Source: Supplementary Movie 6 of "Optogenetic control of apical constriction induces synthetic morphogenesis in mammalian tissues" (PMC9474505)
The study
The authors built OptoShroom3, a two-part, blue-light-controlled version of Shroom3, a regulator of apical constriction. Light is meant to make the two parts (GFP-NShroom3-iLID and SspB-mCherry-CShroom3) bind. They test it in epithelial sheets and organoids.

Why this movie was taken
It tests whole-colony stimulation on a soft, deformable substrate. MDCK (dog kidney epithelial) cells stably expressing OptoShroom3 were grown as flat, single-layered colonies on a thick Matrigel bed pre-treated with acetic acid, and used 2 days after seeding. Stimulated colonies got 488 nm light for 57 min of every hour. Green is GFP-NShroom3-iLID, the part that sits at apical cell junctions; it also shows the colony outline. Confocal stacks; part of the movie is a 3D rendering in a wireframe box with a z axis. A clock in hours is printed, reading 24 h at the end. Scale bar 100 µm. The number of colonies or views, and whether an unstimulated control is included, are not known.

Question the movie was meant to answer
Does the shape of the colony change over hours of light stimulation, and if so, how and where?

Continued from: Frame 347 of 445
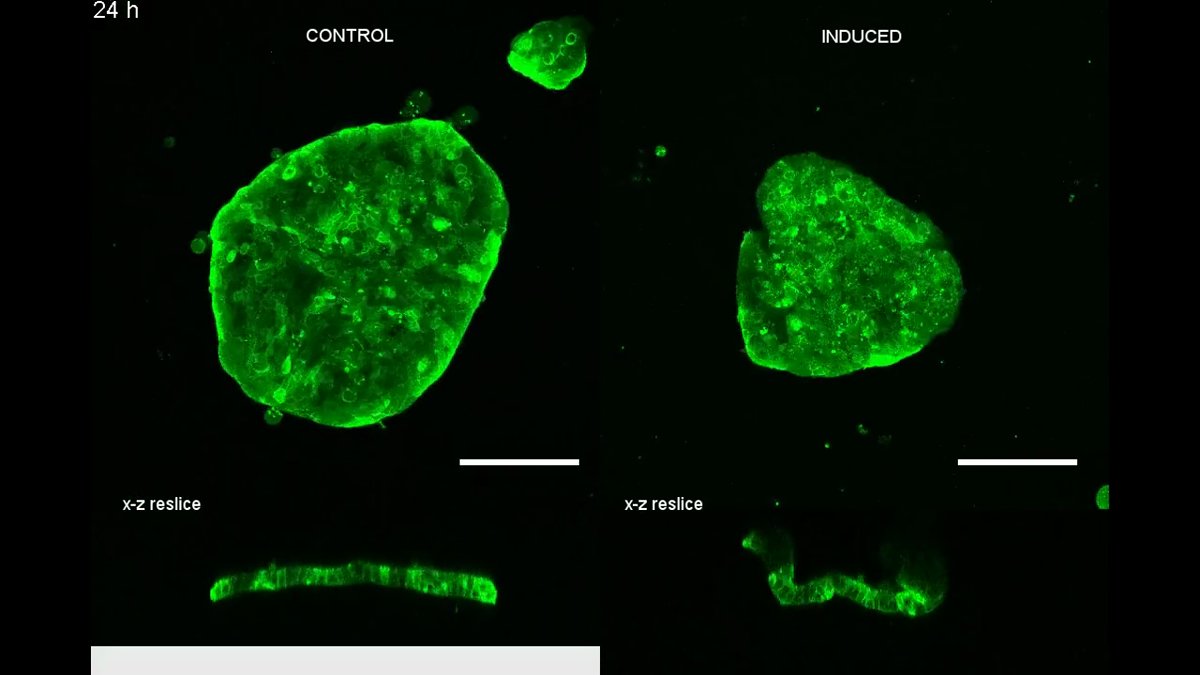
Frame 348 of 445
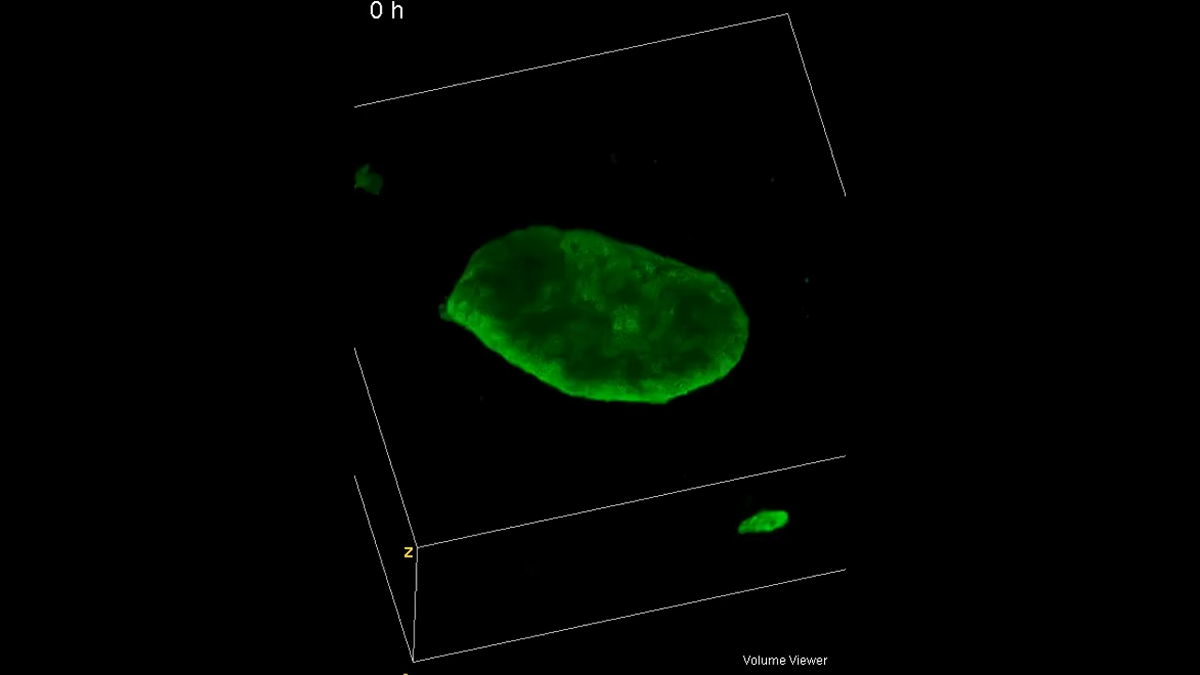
The colony starts again as an unfolded sheet: the clock is at 0 h, and a tilted 3D rendering replaces the paired views, so nothing has relaxed. At this stage its cells form one continuous, gently convex plate with no groove, notch or raised wall anywhere along the margin. The near edge shows as a bright band that seems to slope away from the plate, which could be the drooping rim seen in section. Its GFP signal probably reflects border cells viewed through their sides, rather than extra NShroom3 recruitment.

This view matters because a single section can miss how a bend runs around the margin. If apical tension overcomes the resistance of the gel and basal adhesion, the whole rim should rise around a floor, and walls should become visible in depth. The colony is unlabelled, and at this tilt its outline fits neither of the two paired colonies clearly, so only its behaviour can suggest whether it was stimulated. Nor is it marked whether the apical or basal face is toward us. Two small neighbouring clusters lie near the edges of the imaged volume, so they are poor references for movement.

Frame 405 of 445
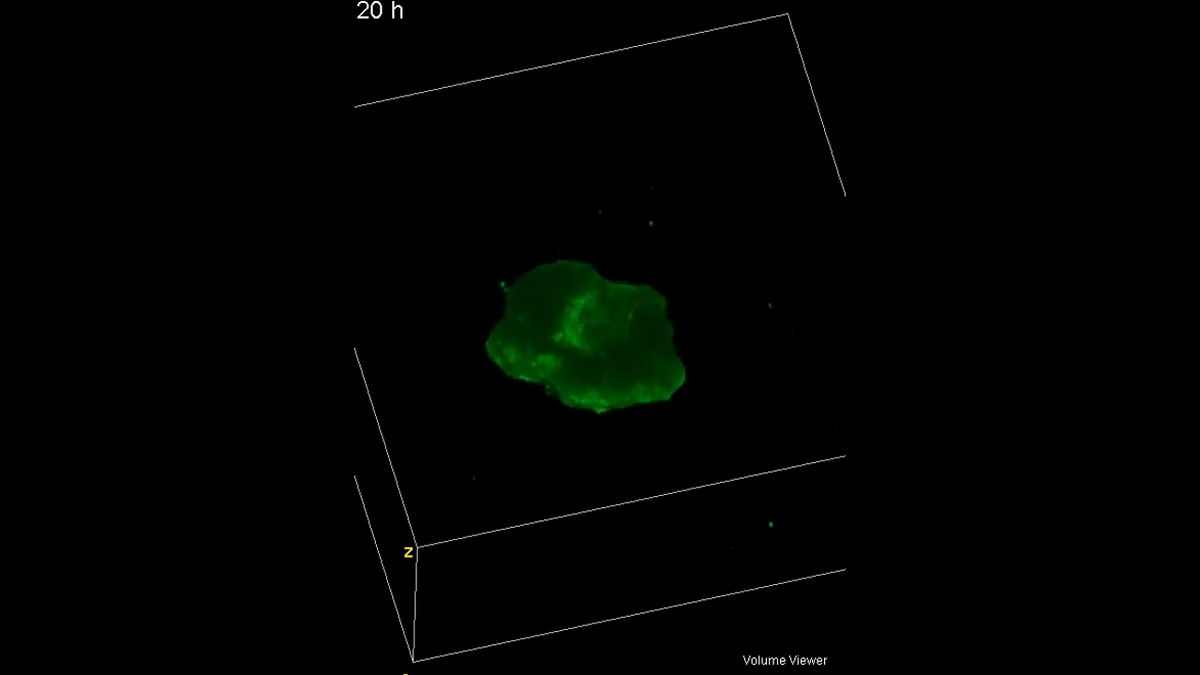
The rendered colony turns from a gently convex plate into a lobed, shrunken sheet, and the rendering suggests it bends around much of its margin. Its projected outline loses over 40% by 20 h, several times the loss seen in the unstimulated control, so it is almost certainly a stimulated colony. Whether it is the one in the paired views stays open: a notch and small flap do form by 12–14 h, but I cannot match them to particular places on that colony. The clock resets once, so this is a second pass and not recovery.

Most of the long-axis shortening, about 30%, occurs by 14 h. The outline's area barely falls in the first 6 h, because the short axis grows as the long one shortens. From 14 to 20 h the span falls little further, but several bulges separated by indentations replace the smooth edge, as expected if lifting walls must pleat surplus margin.

The continuous GFP-NShroom3-iLID band along the near rim breaks into patches after 14 h, while a bright patch persists near the middle. Probably the rim has rotated relative to the view; the stimulated colony's flat projections keep their brightness over these hours, which makes bleaching a less likely cause.

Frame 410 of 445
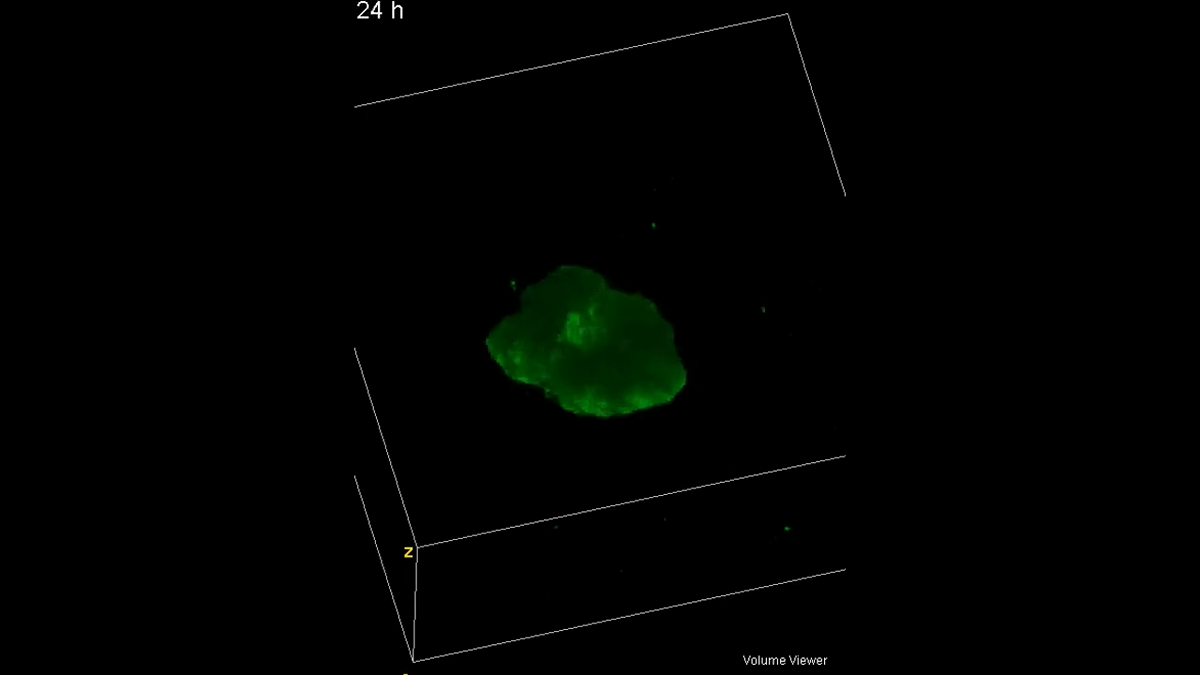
The stimulated colony spends its last four hours deepening existing folds rather than contracting as a whole. Its long span barely changes between 20 and 24 h and its outline loses only about 6%, but the far lobe narrows and the indentation separating it from the pointed lobe sharpens, while the shoulder on its other side rounds off. These changes continue in the same direction through 22 h. Sustained apical tension probably still bends the margin, with surplus edge gathered into pleats as the walls rise, while crowded cells and the joined sheet resist further in-plane shrinkage.

The central GFP-NShroom3-iLID patch shrinks from an elongated streak to a compact spot, encircled by dimmer tissue. It may mark part of the floor, increasingly hidden or shaded by the surrounding folds, but the rendering does not show which face we see; a fall in NShroom3 there is possible but not shown. A steady span in this tilted view does not contradict the narrowing section seen earlier, because raised walls can still add to the outline and the two views may cut different axes, or even different colonies.

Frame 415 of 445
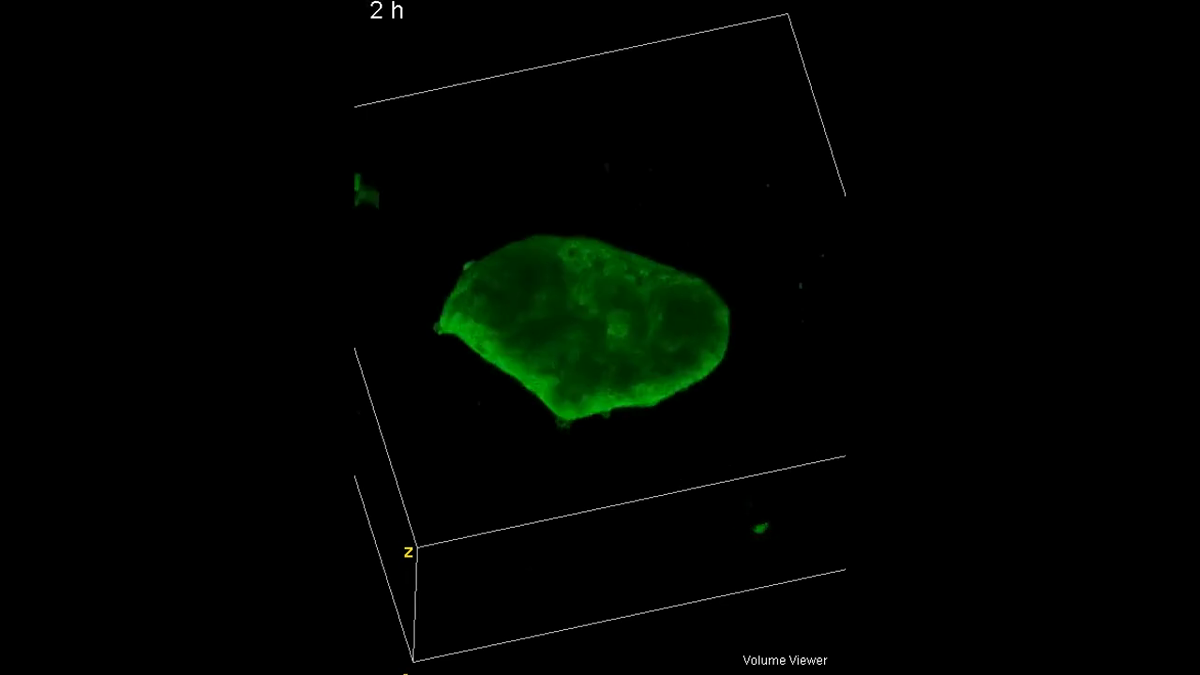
The stimulated colony has not unfolded. The clock returns to 0 h for another replay, now at 2 h, and the margin changes shape before any rim visibly lifts. The long span shortens by only about 5% while the short span grows by about 8%, so the projected outline hardly loses area. The smooth near edge becomes angular: straighter stretches meet at a new corner that juts outward, with small cells or blebs at its tip. Contracting tissue may retract between points where border cells still grip the Matrigel, with the corner as one such anchor. A local change of height would also make it project in this tilted view, and active spreading is possible.

This first step need not be a response to sustained light. In the paired views the unstimulated control lost about as much area in its first 2 h as the induced colony, so early settling or brief activation during imaging is a sufficient explanation.

The near rim keeps its continuous GFP-NShroom3-iLID band and no wall rises. A small bright central patch is already present at 0 and 2 h, so brighter cells in the interior need not mean folding.

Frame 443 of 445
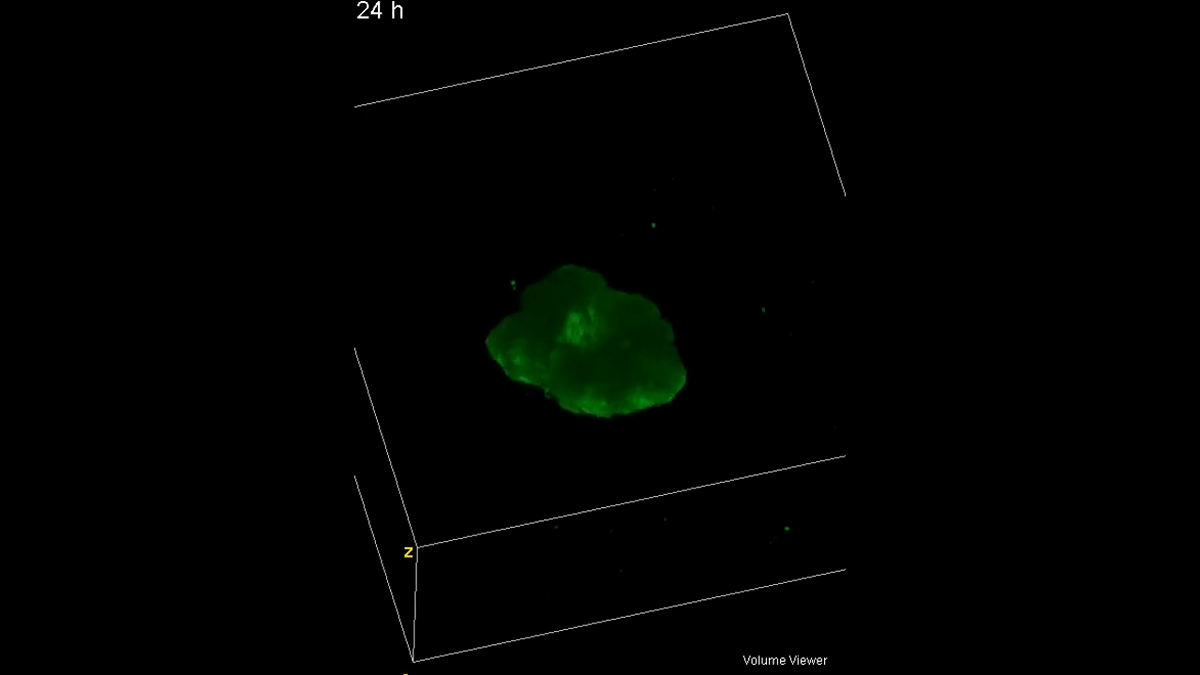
The stimulated colony first rounds up and only then folds into lobes. Its long span falls by about a third between 2 and 16 h and then barely changes. Its short span grows by roughly a tenth until 6–8 h before shrinking, so early tension pulls in the pointed end more than it shrinks the sheet evenly, although in this tilted view a rim changing height could also lengthen the short span.

The corner I suggested was an anchor persists through 8 h, blunts by 12 h and is gone by 16 h. The side flap and notch form by 10–12 h, and the near rim's GFP-NShroom3-iLID band breaks up between about 14 and 18 h. That timing fits resistance at the margin giving way so the rim can turn. Border cells could release the Matrigel, or the gel could yield and come up with them, as it does in the same authors' recording on bead-labelled Matrigel (Supplementary Movie 7). Neither adhesion nor gel is labelled here.

Folds remain mobile: the side notch becomes shallow by 24 h while lobes elsewhere sharpen, so tension probably redistributes along the joined margin. The 24 h bright spot arises mainly from a broader streak seen at 16–20 h, not from the small patch present at the start.

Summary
OptoShroom3 lets light raise contractility at the apical junctions of a joined epithelial sheet. By design, light makes GFP-NShroom3-iLID capture SspB-mCherry-CShroom3, which should bring ROCK to the junctions, activate myosin II and shrink the apices. At 0 h both MDCK colonies are nearly flat monolayers with some rims drooping toward the Matrigel. In the first 2 h both lose a similar 7–9% of their area, so this step is not specific to sustained light. The control then stays nearly constant, with its ends down, while the stimulated colony keeps contracting: its area is down about 30% by 16 h, its section shortens from about 310 to 230 µm and the cell layer thickens slightly. Bending follows in steps. One end is raised by 8–10 h and the other lifts by 14 h; from 16 to 24 h both walls rotate upward at peripheral hinges around a humped floor of roughly 120 µm, with little further loss of tissue length. The 3D view shows a colony's margin becoming lobed, with folds that shift until 24 h. Probably, sustained apical tension acts throughout, and local resistance from gel and adhesion decides when each rim lifts. The returns to 0 h are replays, so recovery in the dark was not tested here. In the same authors' bead-labelled recording (Supplementary Movie 7), a folded colony had not reopened 12 h after the light stopped.

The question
Yes: the stimulated colony contracts and folds upward into a cup over 24 h, with the bend concentrated near its margin. The paired views show this best: flat sheets at 0 h (frames 251, 283, 315), upturned rims by 16 h (270, 335) and steep walls by 24 h (280, 313, 347). The 3D rendering (405–443) shows lobing around much of the edge, though it is unlabelled and I could not confirm that it is the same colony. The control ends only about 8–10% smaller, with drooping ends, which argues against spontaneous curling.

The movie clearly answers whether, how and where this colony changes shape, but only partly why. The paired views show one colony per condition, one wall leaves the imaged volume, and neither apical area, myosin, adhesion nor the gel is measured.

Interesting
1. Contraction precedes most of the folding, and margins lift at different times. Gel resistance or basal adhesion may set a threshold for bending. I am confident of the order in this colony and unsure of the cause. In Supplementary Movie 7 the bead-labelled Matrigel rises against the folding rim with no visible gap, which favours a yielding gel over simple peeling, at least there. Label focal adhesions alongside such beads, then vary gel stiffness; a softer gel should bring lifting forward, while blocking integrins would test whether attachment restrains the rim or transmits its pull.

2. The floor stays humped, apparently with its apical side outward, while the rim curls the other way. Compression from the lifting margin may buckle the interior, or patchy OptoShroom3 levels may bend it unevenly. I am fairly sure of the shape and unsure of the mechanism. Compare local GFP and mCherry levels with curvature, and stimulate only the rim or only the centre.

3. A flap and notch form in the paired views by 14–16 h and the notch deepens to 24 h; in the 3D rendering a side notch becomes shallow while other lobes sharpen. Surplus margin may pleat, with tension redistributing along it. I am moderately sure, since a tilted view can mislead and the two notches may not be the same. Repeat with circular and pointed micropatterned colonies, and cut the margin by laser.

